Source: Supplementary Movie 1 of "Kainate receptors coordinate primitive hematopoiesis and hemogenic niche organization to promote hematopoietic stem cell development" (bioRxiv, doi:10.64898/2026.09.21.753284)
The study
The authors lower the activity of kainate receptors (glutamate-gated ion channels) in zebrafish embryos, by morpholino, CRISPR or inhibitors, and examine early blood cells, vessels and hematopoietic stem and progenitor cells (HSPCs).

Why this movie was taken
It belongs to a set of three live recordings of the dorsal aorta region, in control embryos, grik1b morphants and grik5 morphants. This one is taken to be the control, from the order in the legend; no genotype is printed in the frames. The embryo is flk1:mCherry;runx1:eGFP: endothelial cells are magenta (pseudocolored mCherry) and runx1 reporter cells, used to mark HSPCs, are green. Single panel, both channels merged. Each frame is a maximum-intensity projection of a spinning-disk confocal stack (11 planes, 5 µm apart), one every 5 min for 10 h, starting at 30 hours post-fertilization and corrected for drift. The printed clock starts at 0:00:00. Scale bar 20 µm.

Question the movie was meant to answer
Where are the green cells relative to the magenta endothelium, and do their number, shape or position change over the 10 h?

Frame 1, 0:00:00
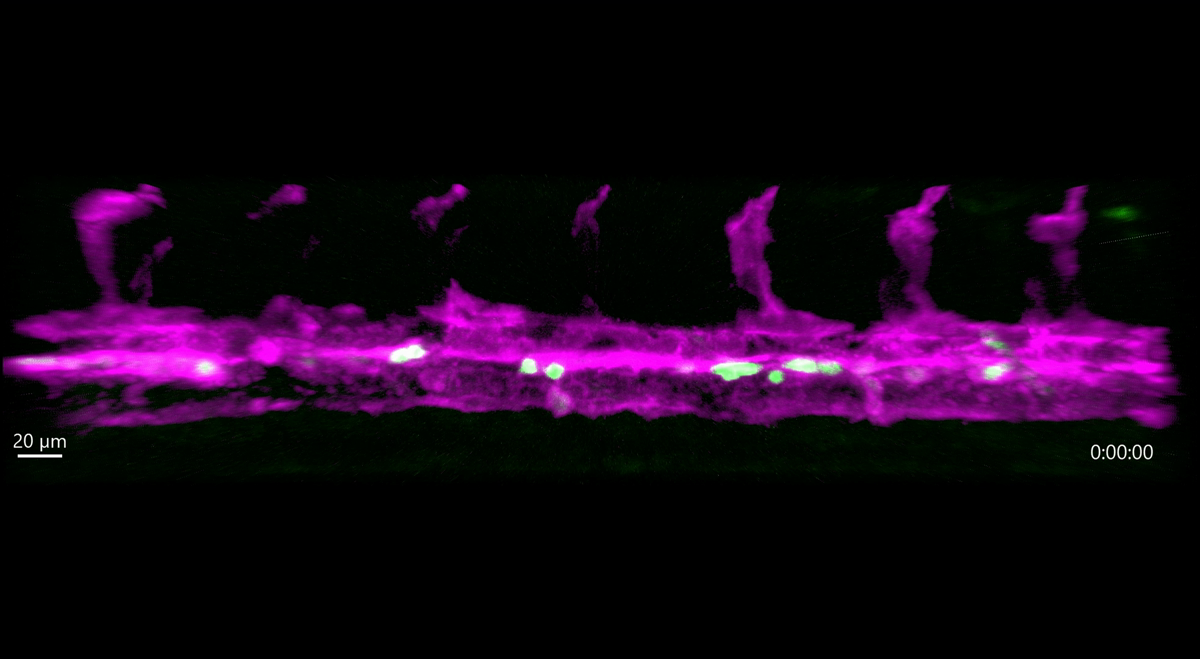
This is the trunk axial circulation at the stage when the embryo starts making its definitive blood stem cells. Endothelial cells carrying flk1:mCherry form two stacked tubes, most simply read as the dorsal aorta above and the posterior cardinal vein below, with intersegmental vessels rising between the somites. From other work, some endothelial cells in the aortic floor switch on runx1 and become hemogenic: blood flow and Notch signalling help specify them, and Runx1 lets them bend out of the wall, round up and leave toward the space above the vein, largely from about 30 hours onward. They then enter the vein and travel to the caudal hematopoietic tissue. The study asks whether kainate receptors influence this output; this presumed control supplies the normal course.

At 30 hours the program is already on in scattered cells. Roughly ten runx1 reporter cells lie mostly along the strongly labelled boundary where aortic floor meets venous roof. Several are stretched along the vessel axis, as expected of cells still in the wall, while a few are compact and round, possibly further into the transition. Many overlap flk1 signal, consistent with endothelial identity, though the projection could superimpose separate cells. In the close-up, one bright cell sits at this boundary and a dimmer one lies higher, over the aorta.

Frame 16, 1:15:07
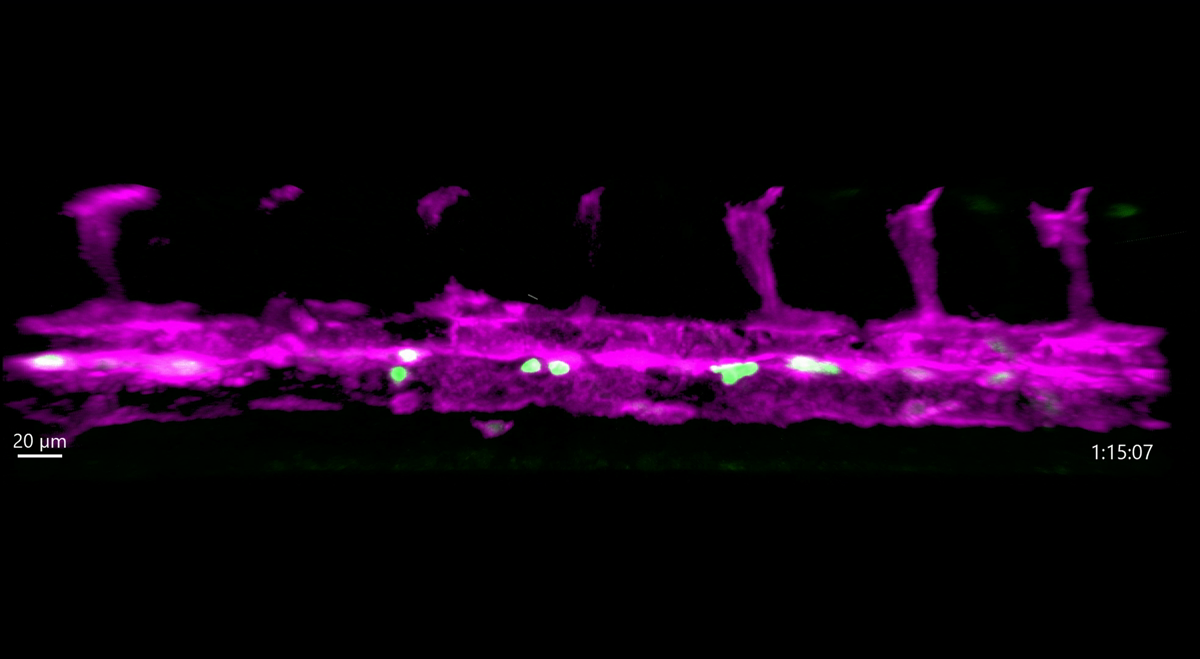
One hemogenic cell now leaves the aortic floor, and it does so quickly. At the site toward the left, two reporter cells lie flat against each other until 0:40. From 0:45 beads of reporter signal extend below one of them; by 0:50 a small body lies under the wall while its source shrinks, and by 0:55 the floor position is empty and a full-sized cell lies beneath. The cell appears to squeeze through the wall within about ten minutes, rounding up by 1:10 next to the partner that stays behind. Two cells before and two after make division unlikely here.

Farther right, a small flk1-poor reporter cell already below the floor behaves differently. It drifts toward the large flat cell, passes beneath it at 0:55, shows on its far side at 1:00 and is gone by 1:05, while the large cell keeps its size. It has probably moved off into the vein or out of depth rather than merged. The round pair between these sites barely changes, so emergence is not synchronous.

Along the venous floor, weakly runx1-positive, flk1-positive cells also shift, and one pushes a process out at 1:00 and lies just below the vein by 1:10. These may be migrating venous endothelial or early myeloid cells, rather than new HSPCs.

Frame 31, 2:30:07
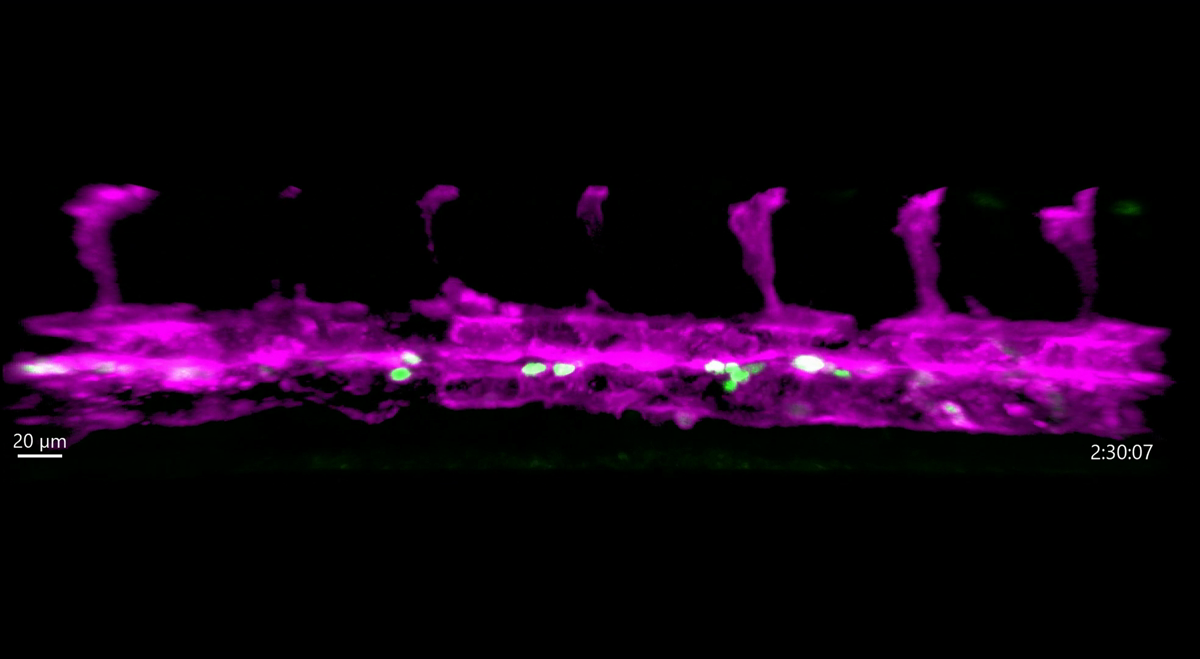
A second emergence site has become active, while the first seems to pause just outside the aorta. On the right of the aortic floor, runx1 reporter cells that formed a flat cluster spread along the floor by about 2:05, then extend a lobe ventrally. By 2:30 a compact, flk1-positive cell remains at the boundary and irregular, flk1-poor reporter cells lie beneath it, the lowest a rounded body on a neck. This suggests cells bending out of the wall, though overlapping cells could be sliding apart. The neighbouring elongated cell contracts into a compact body, with a smaller reporter-positive piece beside it.

At the earlier site, the ventral cell stays beside its floor partner for all 75 minutes, so leaving the wall is not followed at once by entry into circulation. Its weak flk1 signal could reflect loss of endothelial identity.

Toward the right end, the reporter cell that was bright in the floor at the start keeps fading and is nearly lost by 2:15. So slow a decline fits falling expression or movement out of depth better than sudden release. Below it a strongly flk1-positive reporter cell crawls almost 20 µm along the vein, and the weakly positive cell beneath the vein moves roughly 20 µm to overlap the venous floor by 1:50, then dims. Both are probably motile myeloid or venous cells rather than emerging HSPCs.

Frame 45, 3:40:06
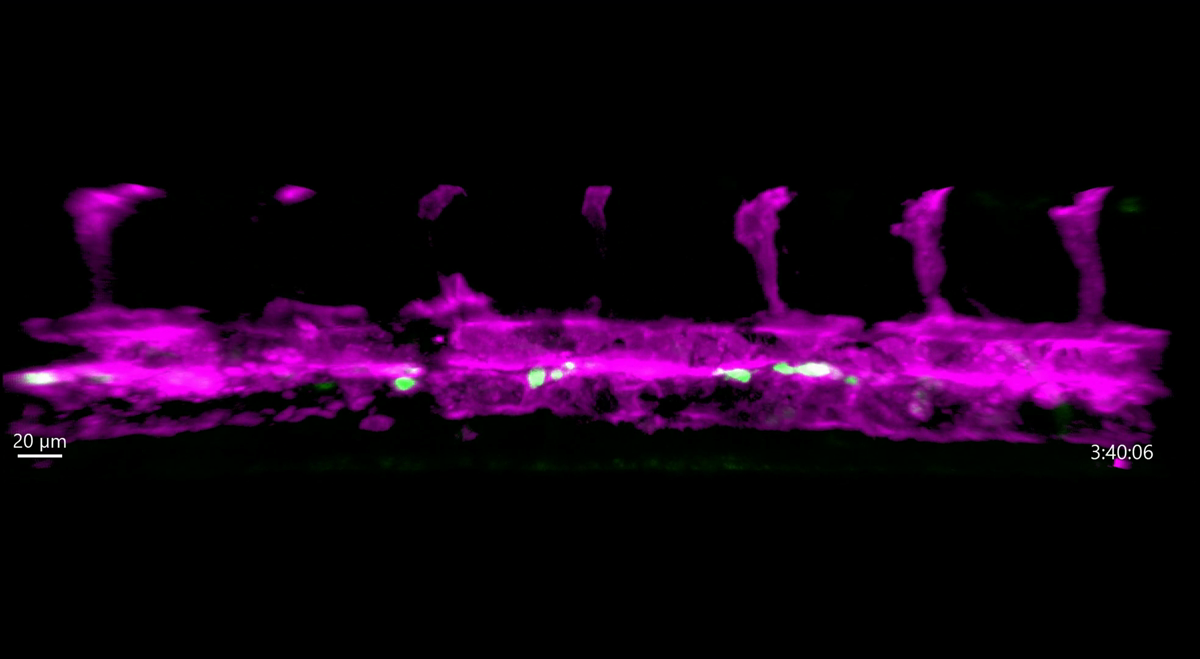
Two runx1 reporter cells hanging below the right aortic floor are now lost, one after the other, which fits release from the wall. The lower one lengthens at 2:45, still joined by a neck, and is absent at 2:50; the next lobe persists until 2:55 and is gone by 3:00. Each step removes roughly a sixth of the cluster's reporter area or more, and the floor cells gain none, so simple retraction is unlikely. At 3:00 a dim, round reporter cell lies about 10 µm away and is gone by 3:05; it may be the second cell departing. Movement out of depth remains possible. A narrow foot that breaks before release is known from other zebrafish imaging [PMC6105311]. A small cell from the cluster then slides along the floor to touch the large flat neighbour by 3:40.

The previously quiet pair is changing. One cell elongates ventrally and shows little flk1, consistent with bending out, while its partner shrinks into small pieces at the boundary; fragmentation, division or partial occlusion could explain this. The first emerged cell still sits just below the floor, over two hours after separating, suggesting prolonged retention in the subaortic space.

Farther right, a dim flk1-positive reporter cell lengthens from the floor into the venous region by 3:40. Beyond it, flk1-labelled venous tissue opens into a gap from about 2:55, probably as endothelial cells rearrange.

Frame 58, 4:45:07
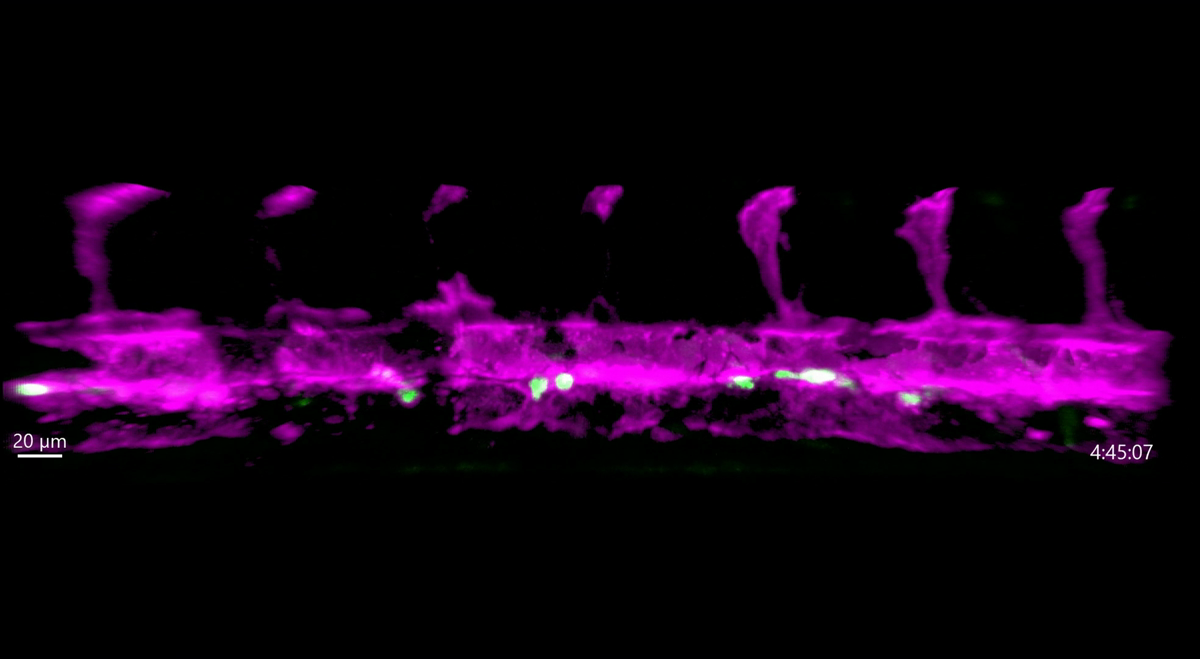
The hemogenic cells keep changing shape on their own schedules, and one has rounded up at the floor. In the pair that was changing at 3:40, the shrunken partner regains a single outline by about 4:00, enlarges, and is a compact, strongly runx1-positive sphere by 4:45. Its fragmentation was therefore only apparent, and irregular shape or occlusion explains it better than death. Rounding may mean it is loosening from its neighbours or entering mitosis; it has not left the boundary.

Farther right, the dim reporter cell that had reached into the venous region shortens toward the floor, and a compact cell becomes distinct just below the boundary from about 4:00 and brightens by 4:25. eGFP usually accumulates more slowly, so a cell contracting or moving into the imaged depth seems likelier than new runx1 activation. Its origin in the floor is not shown.

The first emerged cell still stays beneath the floor, while its partner's reporter signal dims, extending the retention. The venous floor looks more broken, probably through endothelial rearrangement or slight depth drift.

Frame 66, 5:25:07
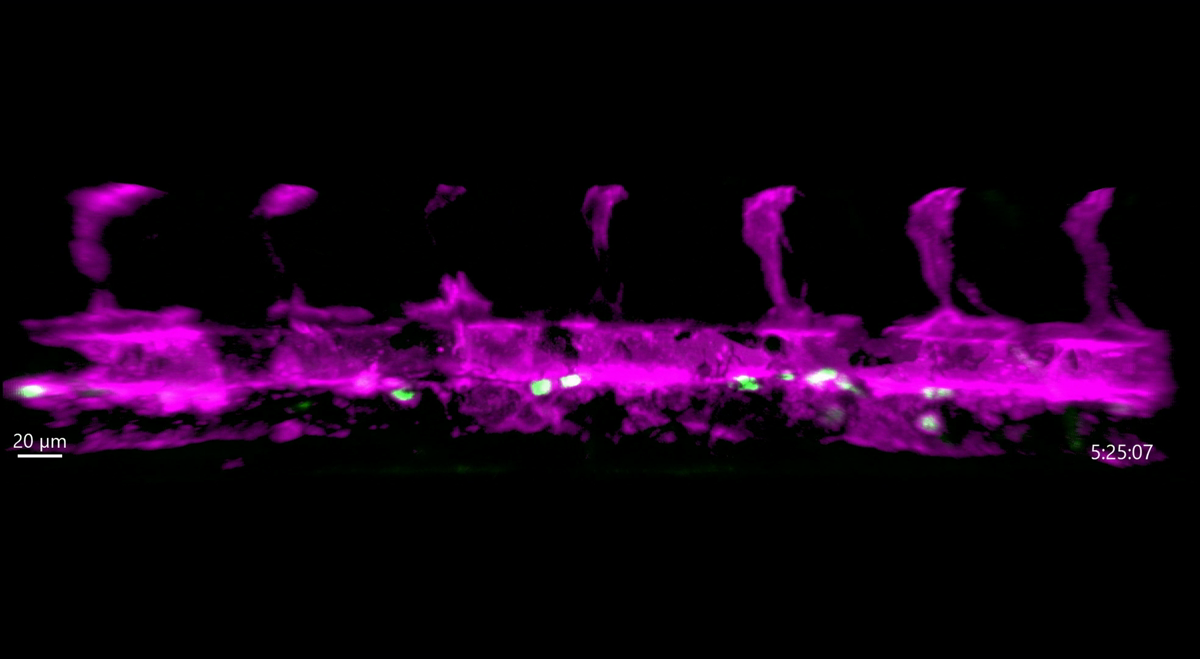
On the right, a runx1 reporter cell makes a deep ventral move, probably from the subaortic space toward or into the vein. The compact cell below the floor looks two-lobed at 4:50 and is one bright, round body at 4:55; by 5:00 a rounded cell with a clear flk1-positive rim lies about 10 µm away, within the projected vein. The reporter signal left at the floor was already there as a fainter neighbour, so the move needs no division. The deeper cell then holds its place until 5:25, so flow is not carrying it off; it may be held by the venous wall or lie outside the lumen.

The large floor cell or cluster becomes irregular. A faint cell sits above it from 5:00 to about 5:15. Below it, a faint tongue reaches down at 5:20 and a separate faint body lies there by 5:25. These could be released neighbours, but similar brief signals elsewhere in the aorta make passing blood cells plausible.

The sphere seen at 4:45 lengthens, narrows at its middle by 4:55 and lies along the floor by 5:00 with its reporter area unchanged. Rounding followed by a waist within ten minutes suggests mitosis, though two overlapping cells or simple flattening could look alike; in other zebrafish work emerging cells do divide [PMC11136496]. The first emerged cell still waits.

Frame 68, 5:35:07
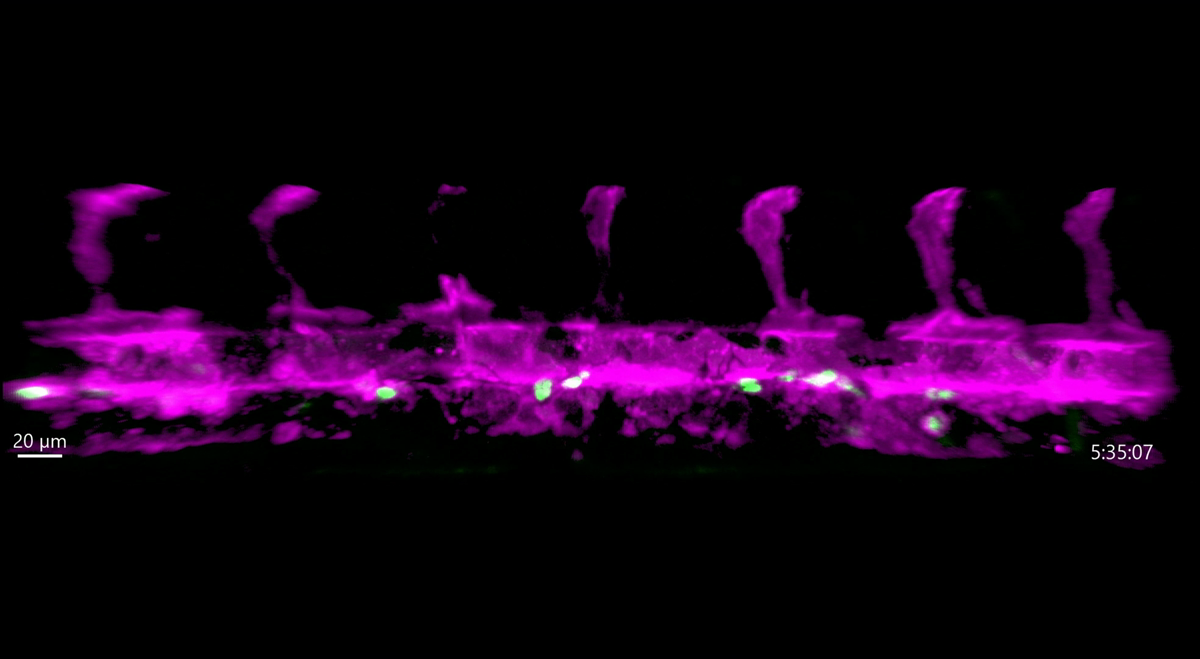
The first emerged cell is now moving along the aortic floor, so its long stay in the subaortic space is not a fixed arrest. It shifts about 7 µm leftward, mostly within the first five minutes, rounding as it goes and then lengthening slightly. It gets no deeper, which suggests crawling or being displaced along the aorta's outer surface rather than entering the vein.

In the central pair, the flk1-poor cell lengthens ventrally again, while its strongly flk1-positive partner stretches obliquely along the floor. Neighbours thus keep deforming in different directions, but neither has left.

The deepest reporter cell on the right barely moves, now at least 35 minutes within the projected vein, supporting attachment or an extraluminal position over free flow. The faint cell beneath the large cluster is lost from its place by 5:35. Dim signal slightly deeper could be the same cell moving or a different one, so its release remains unproven. A faint spot inside the left aorta appears only once, possibly a passing blood cell.

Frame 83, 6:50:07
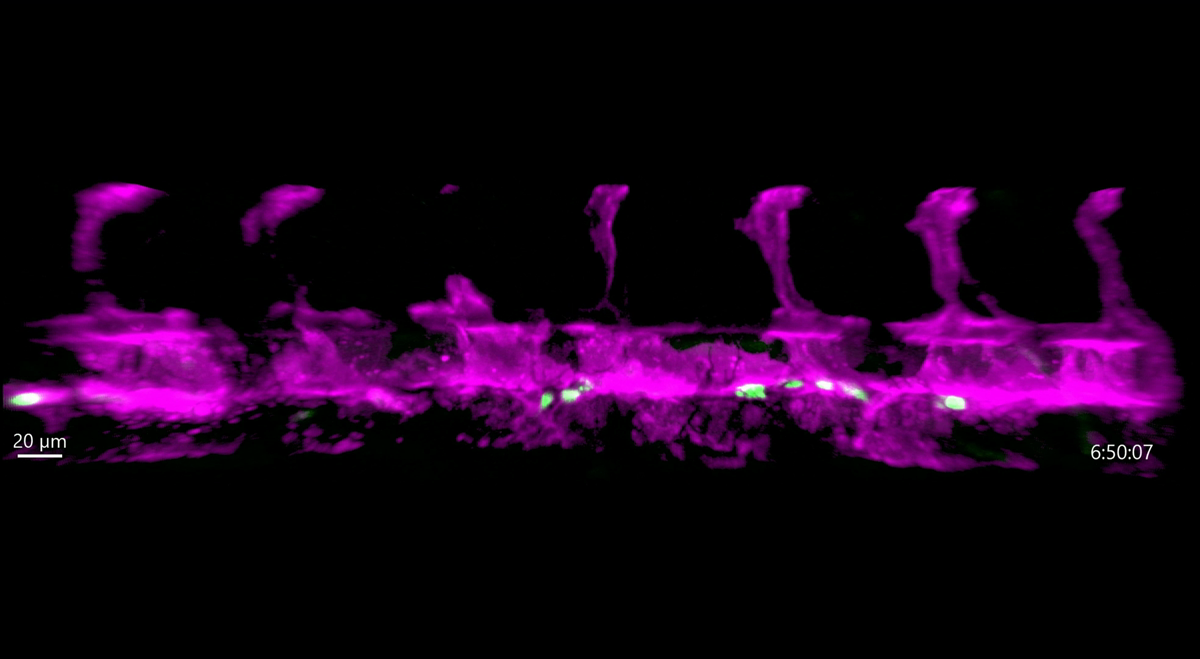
Two reporter cells that had already left the aortic floor disappear from this segment, consistent with release, though not along the same path. The first emerged cell is missing by 5:45. A similarly bright, round cell lies about 25 µm away over the aorta at 5:50 and is gone by 5:55; with no trace in between, it may be the same cell in transit or an unrelated blood cell. The deepest cell on the right instead dims abruptly at 5:50, becomes lobed, moves back up beside the floor by 6:00 and about 13 µm along it by 6:35, then is lost at 6:40. Entry into the vein, movement out of depth or cell death could each explain this.

In the central pair, the flk1-poor cell is two-lobed, pinches at its middle from 5:55 to 6:05 and separates by 6:10. The lower part keeps half the former area, while a compact reporter cell appears beside the flk1-positive partner, so total reporter area is conserved. Division fits well, although two overlapping cells could have parted.

On the right, the cluster is already resolved into distinct bodies by 6:10. The largest loses half its reporter area between 6:15 and 6:20 and its neighbours gain little, so a cell may have left or moved out of depth. The fragmented reporter signal above the deep cell regains a single outline by 5:50, arguing against death there.

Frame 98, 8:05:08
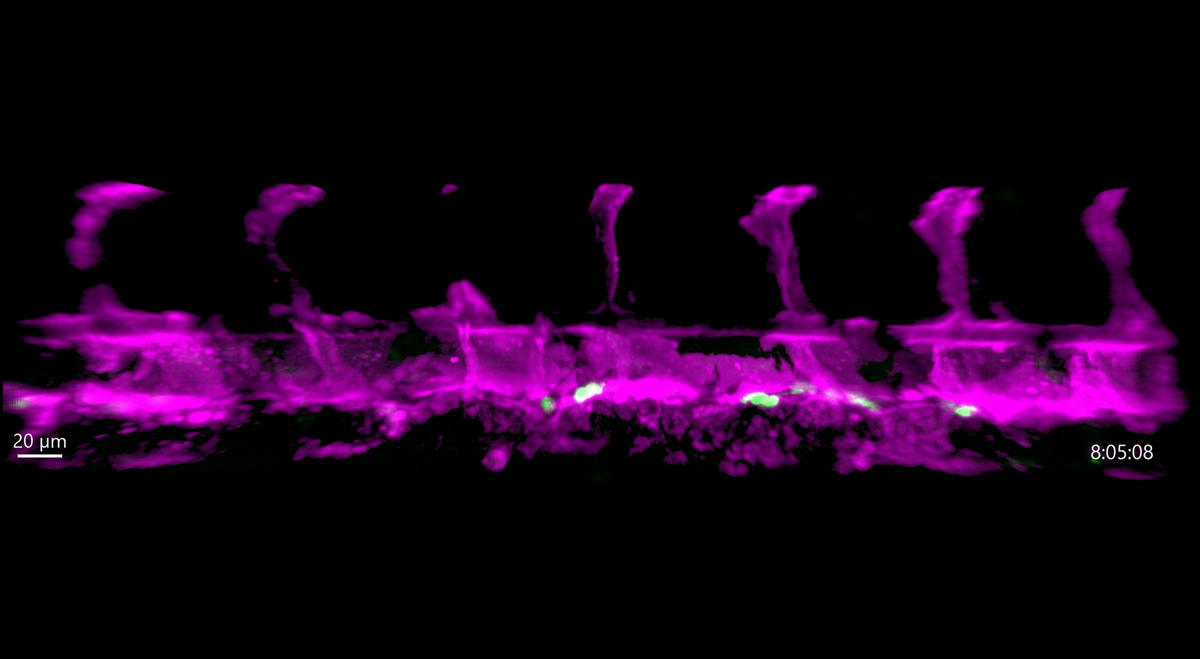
The remaining hemogenic cells mainly reshape along the aortic floor, and none clearly completes a ventral exit. In the central group, the flk1-poor cell stays at its reduced size beneath the floor and dims, so its separation at 6:10 has lasted. The compact cell that appeared then joins the flk1-positive neighbour, parts and joins again, ending as one oblique, strongly runx1-positive body by 8:05. Their contacts are therefore shifting.

The large reporter body to the right is really two closely stacked parts: a dark seam divides it from about 7:10, its outline becomes a sphere at 7:30, and at 7:35 two bodies stand apart with the same total area. By 8:05 they lie side by side along the floor. They may be neighbours sliding past each other or daughters of a division, with the seam as the chromosome plate; its long persistence favours two cells. The neighbours lengthen and weaken.

The bright cell at the far left edge fades abruptly between 7:35 and 7:40, so release or movement out of the imaged volume is likelier than reporter decay. A round, bright reporter cell lies under the far right floor only at 7:25, and another over the left aorta only at 7:50, probably both in transit. Near the right end, the aortic wall's flk1 signal opens into a gap around a persistent weak reporter streak, suggesting endothelial rearrangement or a depth shift rather than HSPC emergence.

